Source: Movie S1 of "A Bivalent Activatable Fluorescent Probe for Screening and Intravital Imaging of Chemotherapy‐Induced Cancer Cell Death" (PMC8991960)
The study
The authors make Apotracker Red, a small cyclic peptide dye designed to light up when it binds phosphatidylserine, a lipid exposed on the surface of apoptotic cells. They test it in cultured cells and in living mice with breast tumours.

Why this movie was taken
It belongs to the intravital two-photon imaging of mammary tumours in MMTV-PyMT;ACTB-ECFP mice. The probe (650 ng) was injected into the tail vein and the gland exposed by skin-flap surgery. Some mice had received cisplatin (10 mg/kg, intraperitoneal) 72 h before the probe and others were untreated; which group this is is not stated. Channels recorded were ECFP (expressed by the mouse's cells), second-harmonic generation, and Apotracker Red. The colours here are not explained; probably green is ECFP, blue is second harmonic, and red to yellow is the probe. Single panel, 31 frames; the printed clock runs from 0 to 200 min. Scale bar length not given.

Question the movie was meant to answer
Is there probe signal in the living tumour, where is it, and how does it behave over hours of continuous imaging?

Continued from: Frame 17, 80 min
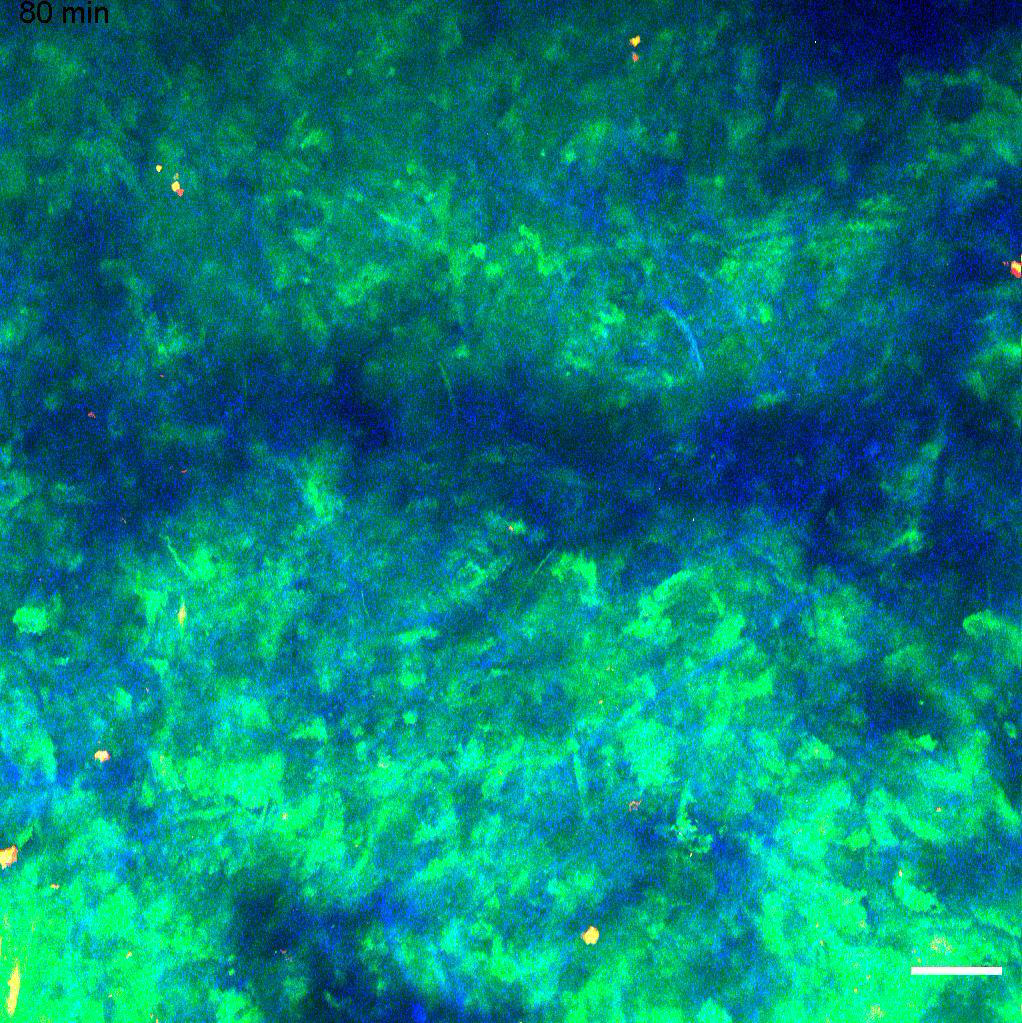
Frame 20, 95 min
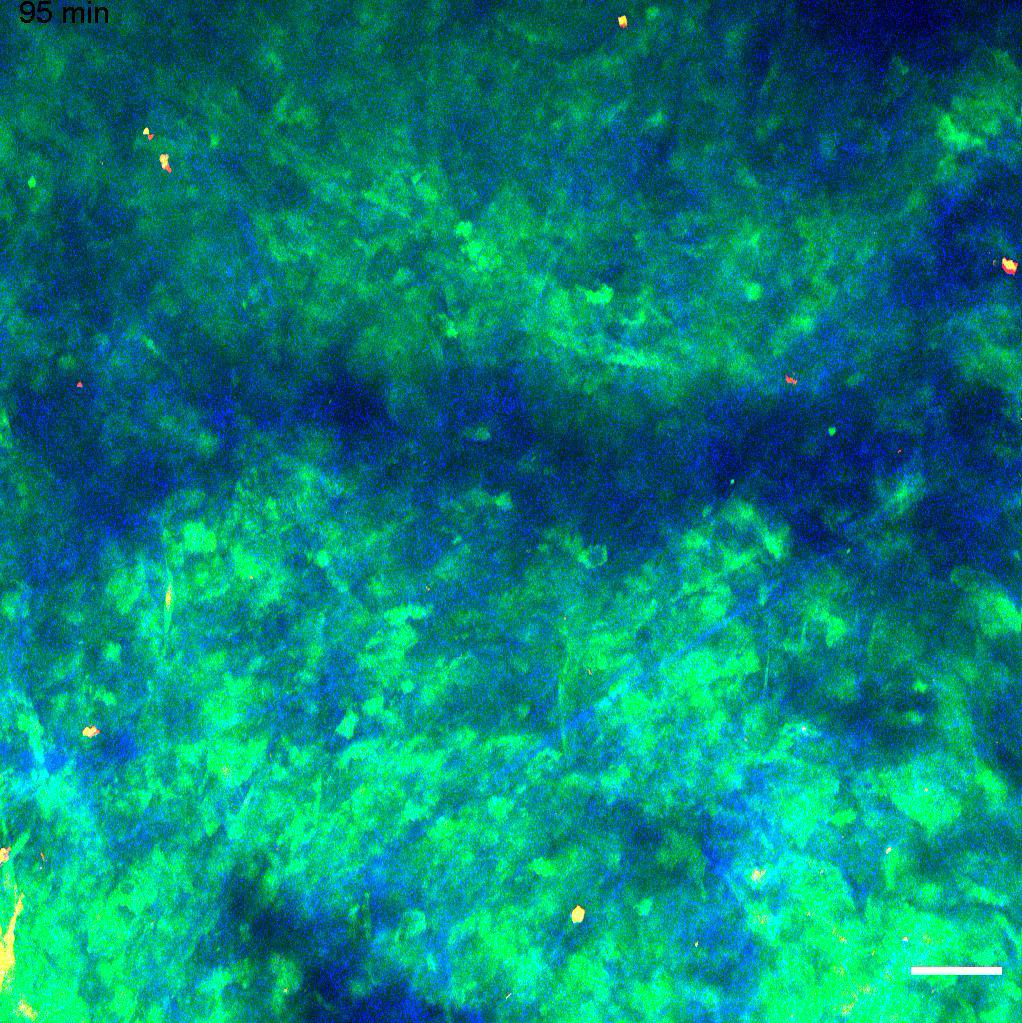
The tumour still shows no spreading wave of apoptosis; its durable probe-positive deposits continue to creep with the tissue, about a quarter of a scale bar. The isolated lower body, the deposits in the upper cell mass, the left-hand body and the slender cell's core all shift similarly, fitting material anchored among cells. The right-margin body and left-margin clump lag well behind, again suggesting debris outside that tissue, while one speck near the ECFP-poor band travels with it. The red-shifted body above the band is back by 90 min in its old place, although the tissue has slid about a scale bar since it was last seen, so it too belongs to a stationary layer.

A ring-shaped ECFP cell comes into view from 85 min, far from the one seen at 55 min and so not the same cell; the curved collagen strand has gone and a straight collagen bundle grows clearer. The plane has therefore probably changed depth, which also explains why a ragged ECFP cell and nearby spot vanish. A hazy deposit beside collagen appears at 85 min, fades at 90 and returns at 95: sectioning fits better than death and clearance.

The elongated structure at the lower left grows longer and brighter beyond what drift explains. Labelled phagocytes, lipid exposure or autofluorescence remain possible, but depth could contribute.

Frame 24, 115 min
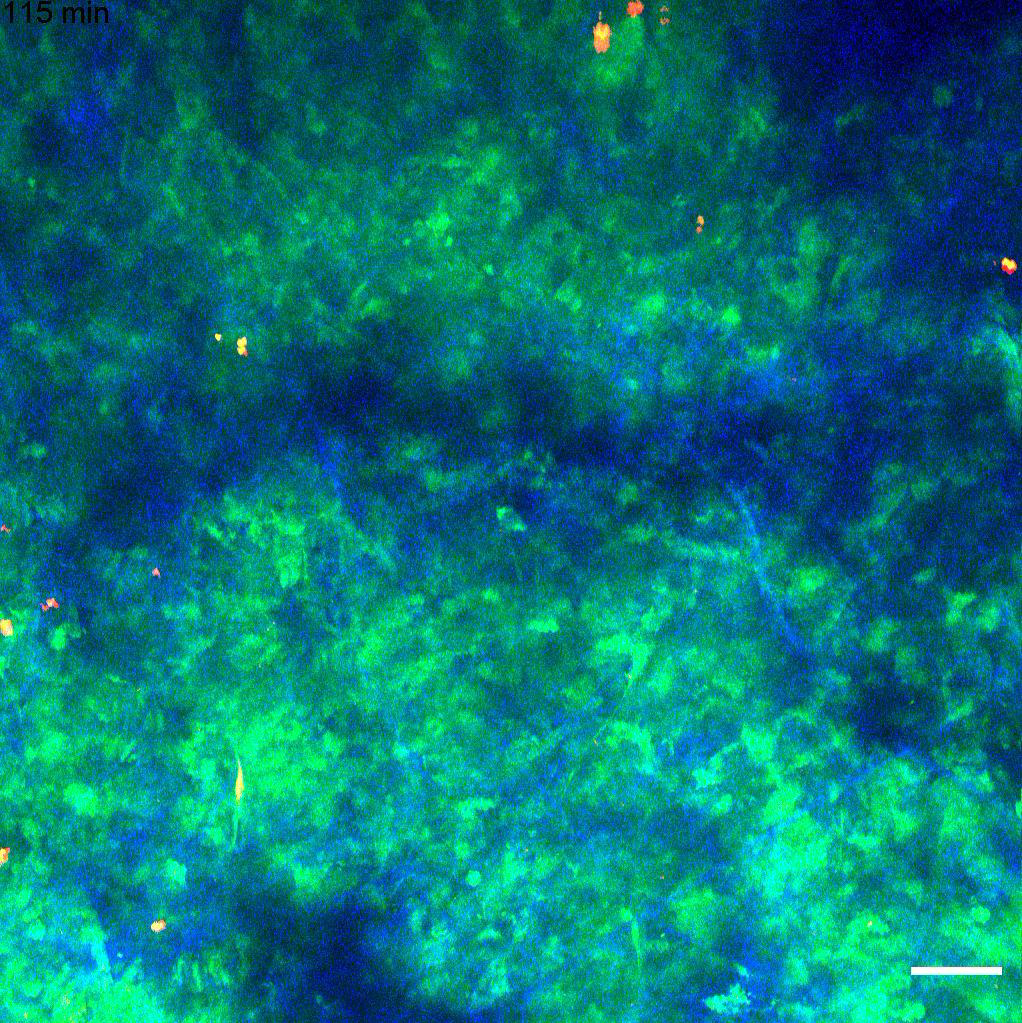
The tumour stays almost still until 110 min, then lies about two scale-bar lengths away at 115, moved as one piece. The small upper pair, the left-hand body, the slender cell's core, a speck and a curved collagen strand that appeared by 105 min all travel almost equally, so dying material remains anchored in tissue that is probably relaxing or moved by breathing. The right-margin body and left-margin clump stay put, strongly supporting debris outside this tissue. The ECFP-poor band and other dark areas again stay put while cells and matrix move past, as expected of a shadow from above.

The large bodies now at the upper edge and most at the left were carried in, not newly dying. The three at the upper edge have nearly the spacing of the clumps seen at the start and the same offset from the isolated body, so they are very probably those clumps, kept for almost two hours. The largest looks smaller, but the plane differs and the others are cut by the edge, so shrinkage is unproven.

The isolated lower body and the elongated lower-left structure were both carried out of the field by this slide. The latter had dimmed at 105 min and recovered by 110, so its earlier loss was not clearance.

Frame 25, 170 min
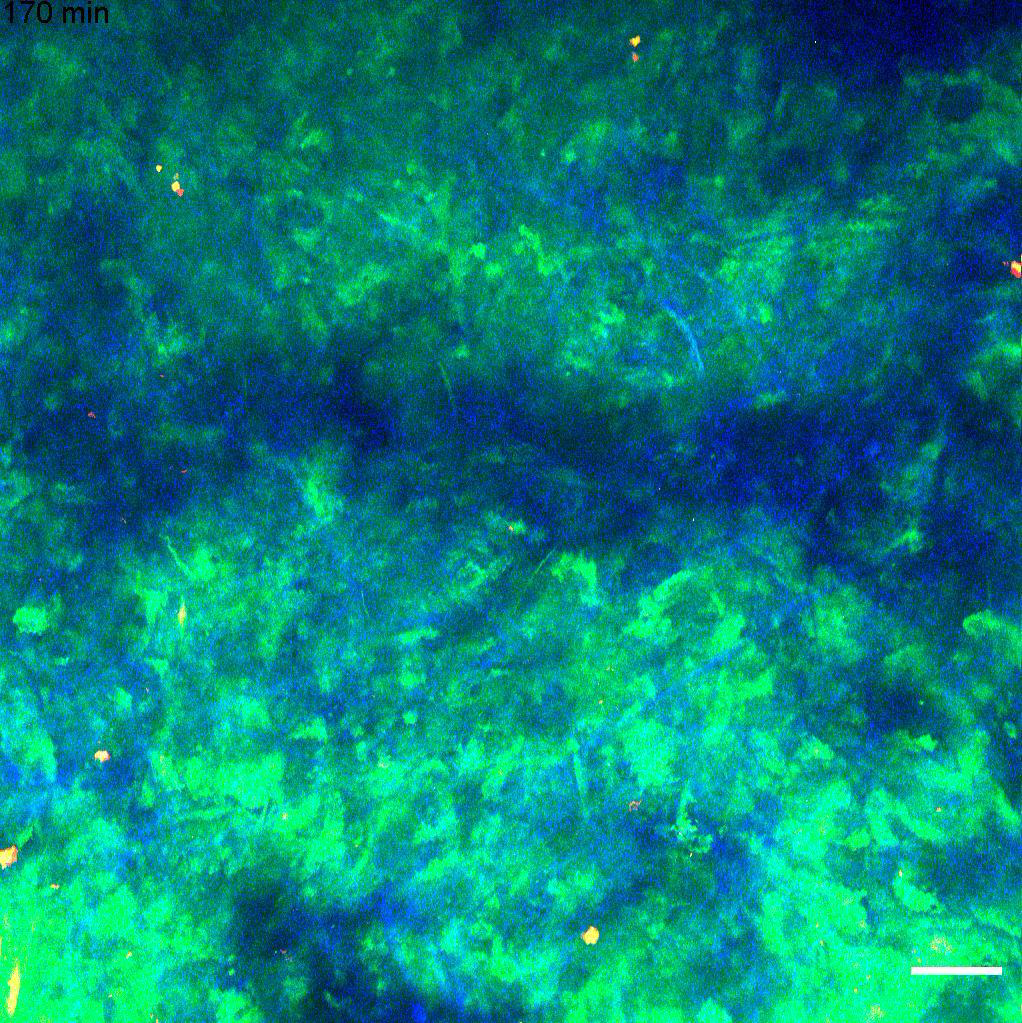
The tumour gives no new information here, because this image is the one labelled 80 min shown again. Every cell, deposit and collagen strand is in the same place, and even the random detector noise is identical; only the clock differs. Living tissue that breathes and drifts cannot return to the same noise, so one of the two clock times must be wrong.

The apparent return of the small upper pair, the slender cell's core, the left-hand body and the curved collagen strand is therefore not evidence that the gland recoiled after the slide seen at 115 min, and deposits cannot be said to have lasted another 55 minutes. The clumps at the upper edge at 115 min are simply not in this field, which says nothing about their clearance.

The movie alone cannot tell which time is right. If the images belong to 80 min, the record ends at 115 min; if they belong to 170 min, the slide and changes of plane read at 80 min happened much later. Either way the image shows anchored deposits and no wave of apoptosis, but it counts only once.

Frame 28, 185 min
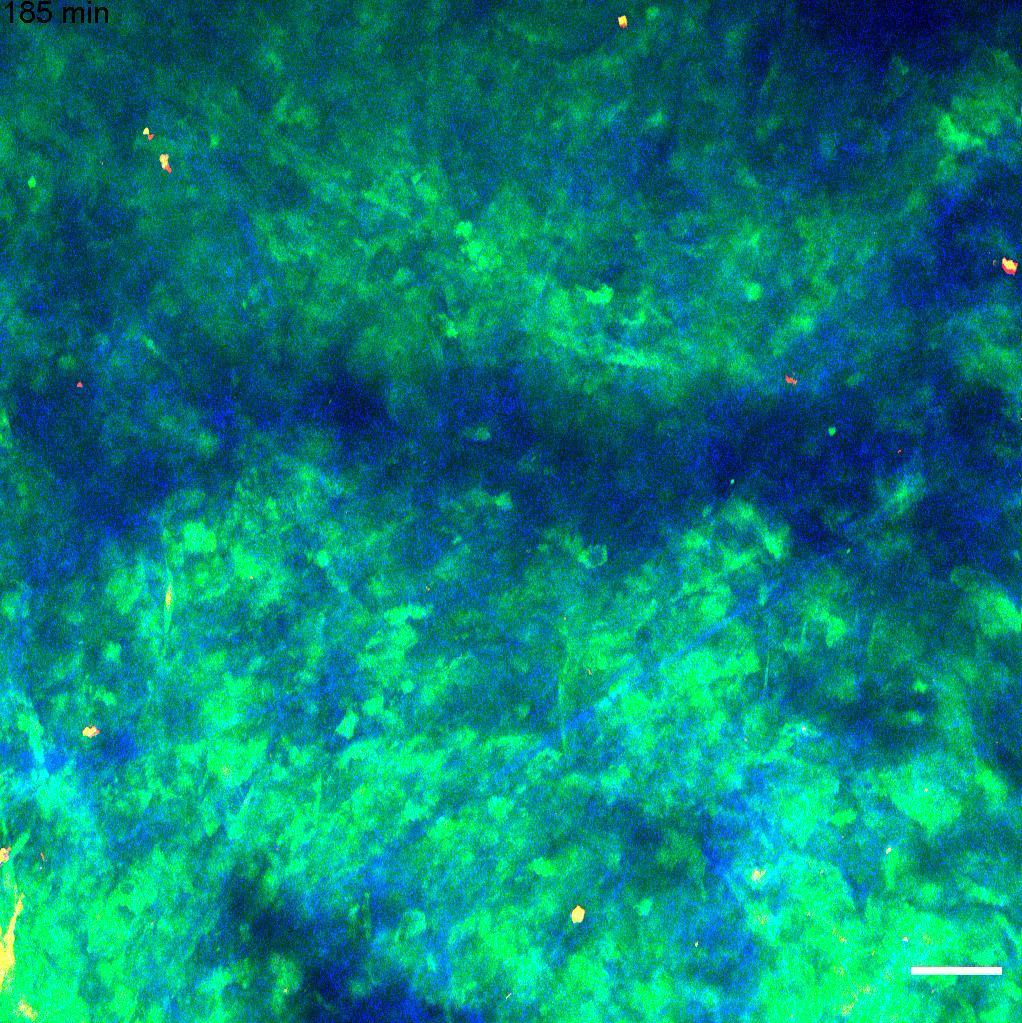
The tumour again shows nothing new: the images labelled 170 to 185 min are those labelled 80 to 95 min, in the same order. The creep of about a quarter of a scale bar by deposits in both cell masses, the slender cell's core and the speck in the dark band is thus the same creep seen once already, as is the lag of the right-margin body and left-margin clump.

The loss of the curved collagen strand and ragged ECFP-bright cell, the arrival of the ring-shaped cell and straight bundle, and the hazy deposit that appears, fades and returns also match the earlier sequence exactly. They do not show the focus revisiting a layer, or a second round of death, uptake or clearance. The probe-like body above the dark band is the red-shifted, stationary one seen before, not a late event.

The biological reading stays as it was: durable deposits held among cells, some debris outside the tissue and no visible spread of apoptosis, established once rather than twice.

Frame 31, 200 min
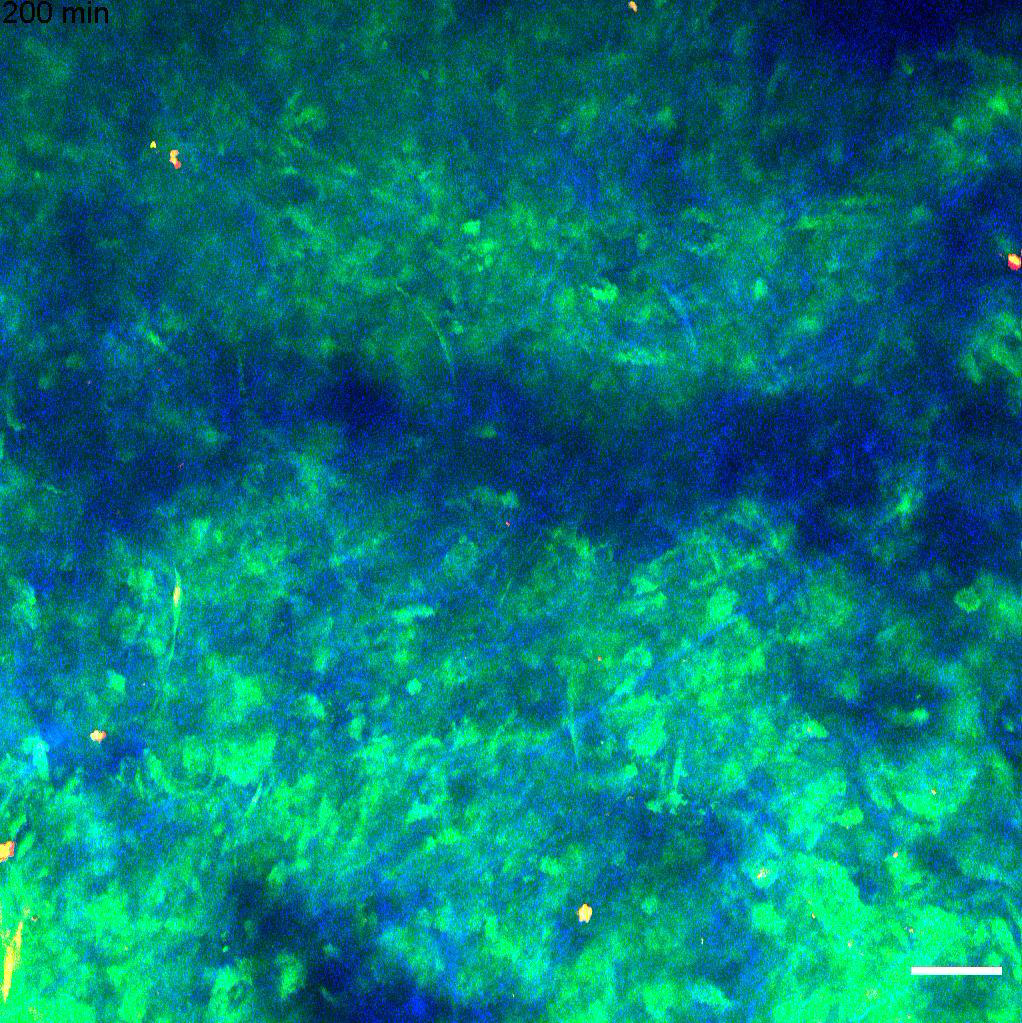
The tumour's last images, labelled 190 to 200 min, repeat those labelled 100 to 110 min, so the movie does not independently show its state at 200 min. The return of the curved collagen strand and ragged ECFP-bright cell, the brief spot beside that cell, the shortened elongated structure at the lower left and the fading of the body above the dark band are all the earlier events again, and cannot support sectioning, clearance or persistence a second time.

What the tumour does show, in the images that are not repeated, is sparse probe-positive deposits that outlast several tissue slides, with the isolated upper body and very probably the three large clumps still present at 115 min. That fits slowly cleared apoptotic debris or dye retained in phagocytes, with no visible wave of apoptosis. The movie cannot separate these or reveal whether cisplatin was given.

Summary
In living cells flippases keep phosphatidylserine on the inner membrane leaflet. In apoptosis, caspases shift the balance toward scrambling, and the exposed lipid marks the cell for phagocytes and should bind Apotracker Red. In this mammary tumour, ECFP-positive cell masses with sparse collagen hold only a few probe-positive deposits, present from 0 min. They persist as the whole tissue slides (by 15, 30, 80 and 115 min on the printed clock), probably through breathing or relaxation of the gland, while focus changes hide and restore structures. Lobes that suggest fragmenting cells in the first half hour line up along one axis in every deposit, so tissue motion during scanning probably makes them.

The images labelled 170 to 200 min are exact repeats of those labelled 80 to 110 min, noise included. Only 24 images are independent, and which clock is right for the repeated seven cannot be told; a companion movie of the study has no such repeats, so this is probably an assembly slip. Persistence is secure to 115 min.

The three clumps of 0 min reappear at 115 min with nearly the same spacing and offset from the isolated body, so they were carried away, not cleared. No wave of apoptosis appears. Right-margin and left-margin bodies and the dark band stay fixed as tissue passes, so the bodies are probably debris outside it and the band a shadow.

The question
The movie answers this partly. Probe-channel signal is present at 0 min and still present at 115 min. It is sparse, sitting as compact deposits among ECFP-positive cells and within or over a few ECFP-bright cells, such as the slender one (20, 75 and 115 min). Frames 0, 35, 75 and 115 min show its behaviour best: deposits move with the tissue and mostly persist, with no clear spread or clearance.

The movie does not show that the signal is bound phosphatidylserine, since engulfed debris, necrosis and autofluorescence remain possible. Drift and focus changes prevent counting deaths or measuring clearance, the repeated images say nothing about 115 to 200 min, and without a known treatment group it says nothing about cisplatin.

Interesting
First, the three clumps keep their arrangement for nearly two hours. This could mean slow clearance, or dye retained after uptake. I am fairly confident they are the same clumps, but not of the cause, nor whether the largest has shrunk. Drift-corrected z-stacks with a macrophage reporter and a pH-sensitive engulfment marker would separate these; depleting macrophages would test their role.

Second, the slender ECFP-bright cell has a probe-like core at 20 min, almost loses it by 40, and keeps it from 45 to 115 min. The broad bright cell beside it holds signal at 0 to 20 min and again by 50 to 75, and an irregular ECFP-bright cell and elongated lower-left structures look similar. They could be phagocytes or fibroblasts with cargo, live cells exposing phosphatidylserine, as stressed viable tumour cells can (PMC12592367), or autofluorescence. That the same cells return is well supported, identity is not. Spectral imaging before injection, a non-binding control peptide and staining for F4/80, fibroblast markers and cleaved caspase-3 would help.

Third, no deposit clearly travels independently within the tissue, so any phagocytes holding them may be sedentary. Confidence is moderate to low, given sparse sampling and drift. Faster volumetric tracking of labelled macrophages relative to collagen would test it.

